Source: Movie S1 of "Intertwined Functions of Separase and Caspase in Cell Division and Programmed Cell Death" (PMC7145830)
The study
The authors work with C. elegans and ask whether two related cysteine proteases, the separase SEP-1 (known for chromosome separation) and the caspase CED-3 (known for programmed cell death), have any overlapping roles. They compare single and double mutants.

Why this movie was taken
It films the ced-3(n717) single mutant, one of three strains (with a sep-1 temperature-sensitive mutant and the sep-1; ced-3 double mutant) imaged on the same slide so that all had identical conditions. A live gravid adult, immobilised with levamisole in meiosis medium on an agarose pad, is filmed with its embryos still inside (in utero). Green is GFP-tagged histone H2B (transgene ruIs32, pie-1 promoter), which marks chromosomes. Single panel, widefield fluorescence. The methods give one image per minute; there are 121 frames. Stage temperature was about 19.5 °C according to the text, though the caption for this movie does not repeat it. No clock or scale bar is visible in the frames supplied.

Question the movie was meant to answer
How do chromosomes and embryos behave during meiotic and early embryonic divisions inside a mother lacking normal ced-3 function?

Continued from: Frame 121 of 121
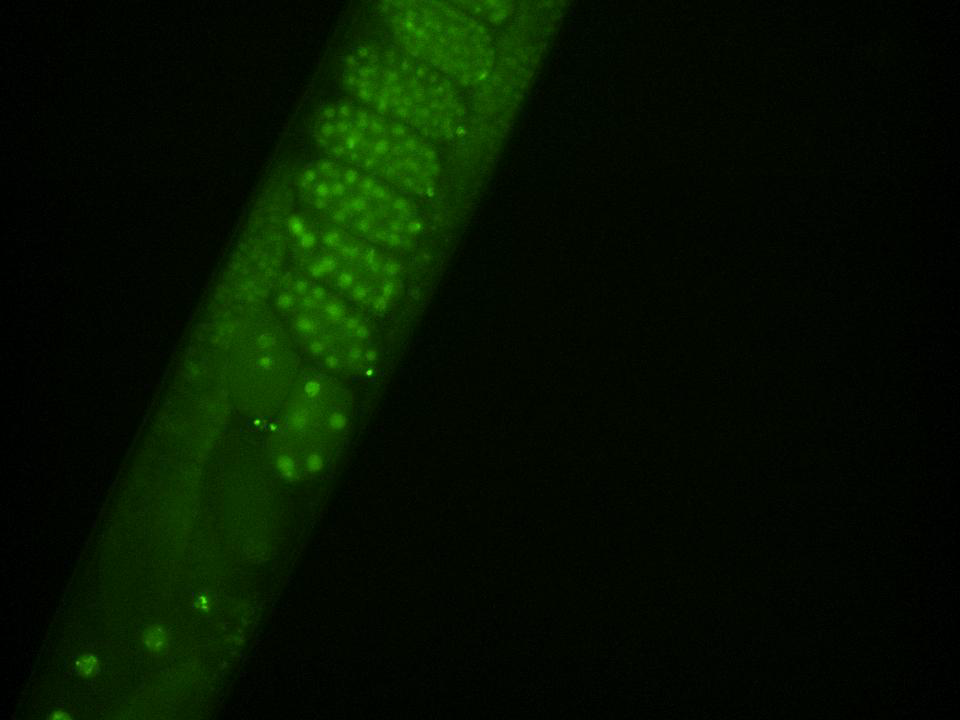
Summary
The hermaphrodite's gonad and uterus work as an assembly line: oocytes mature, ovulate, complete meiosis and begin cleavage while older embryos keep dividing. At one frame per minute, H2B-marked chromosomes show three rounds: oocyte nuclei break down near frames 20–22, 59–60 and 111, ovulations follow near frames 28, 67 and 118, and the first two embryos leave the presumed spermatheca at frames 36 and 73. Three embryos show probable anaphase I, at frames 6–7, 46–49 and 82–84; the last two come about ten minutes after reaching the uterus. Each later splits its chromosomes on the first mitotic spindle, at frames 45, 82 and 120, so the gap is 36–38 minutes every time. AB then divides 17–18 minutes after the zygote in the three embryos that can be timed. AB leads P1, AB daughters lead EMS by about five minutes and P2 by eight to ten, and the next AB round precedes the presumed MS and E divisions. Known biology suggests separase drives each split, but no frame measures its activity.

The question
Mostly answered at this resolution. Chromosomes condense, align and separate without visible bridges or arrest in this ced-3 mutant. Anaphase I, the first mitosis and later cleavages are all seen, and anaphase II is probable in one embryo at frames 61–62, where inner chromatin beside the first polar body splits and one part becomes the maternal pronucleus. The repeated intervals argue against an erratic delay, but a uniform slowing would not show. The sep-1 single mutant's movie also shows orderly divisions, whereas in the double mutant's movie several embryos are misshapen and hold large, confluent chromatin masses. That contrast fits overlapping roles, but each is one animal, there is no wild type, and H2B does not report eggshell assembly, cohesin or protease activity. Programmed deaths normally come later, so apoptosis is not tested.

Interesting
First, in three embryos one of two anterior polar bodies disappears from the edge as AB divides, and one to four minutes later a chromatin dot lies beside the AB daughters (frames 8–12, 63–66 and 100–102). It is probably the second polar body, perhaps carried by AB's cortical flow toward the furrow. In other work AB cells engulf it about 5 minutes after the four-cell stage, and it dies without apoptotic regulators [PMC11581207], so little dependence on CED-3 would be expected. Whether it is inside a cell here is unknown; membrane and phagosome markers would tell.

Second, ovulations are roughly 39 and 51 minutes apart, longer than the 20–25 minutes usually quoted per gonad arm in young, well-fed hermaphrodites. In the sep-1 single mutant's movie, oocyte nuclei break down about every 28–33 minutes, also slow but less so. Levamisole and mounting could slow both animals; age, sperm supply or genotype could explain the difference. More animals, sperm counts and unanaesthetised imaging would help.

Third, newly ovulated oocytes carry their chromosomes at the trailing end, and presumed sperm pronuclei appear opposite. This is fairly clear, and fits other work in which sperm entering first at the leading end sets the posterior. Labelled sperm and PAR-2 imaging would test whether entry site predicts polarity in this crowded uterus.

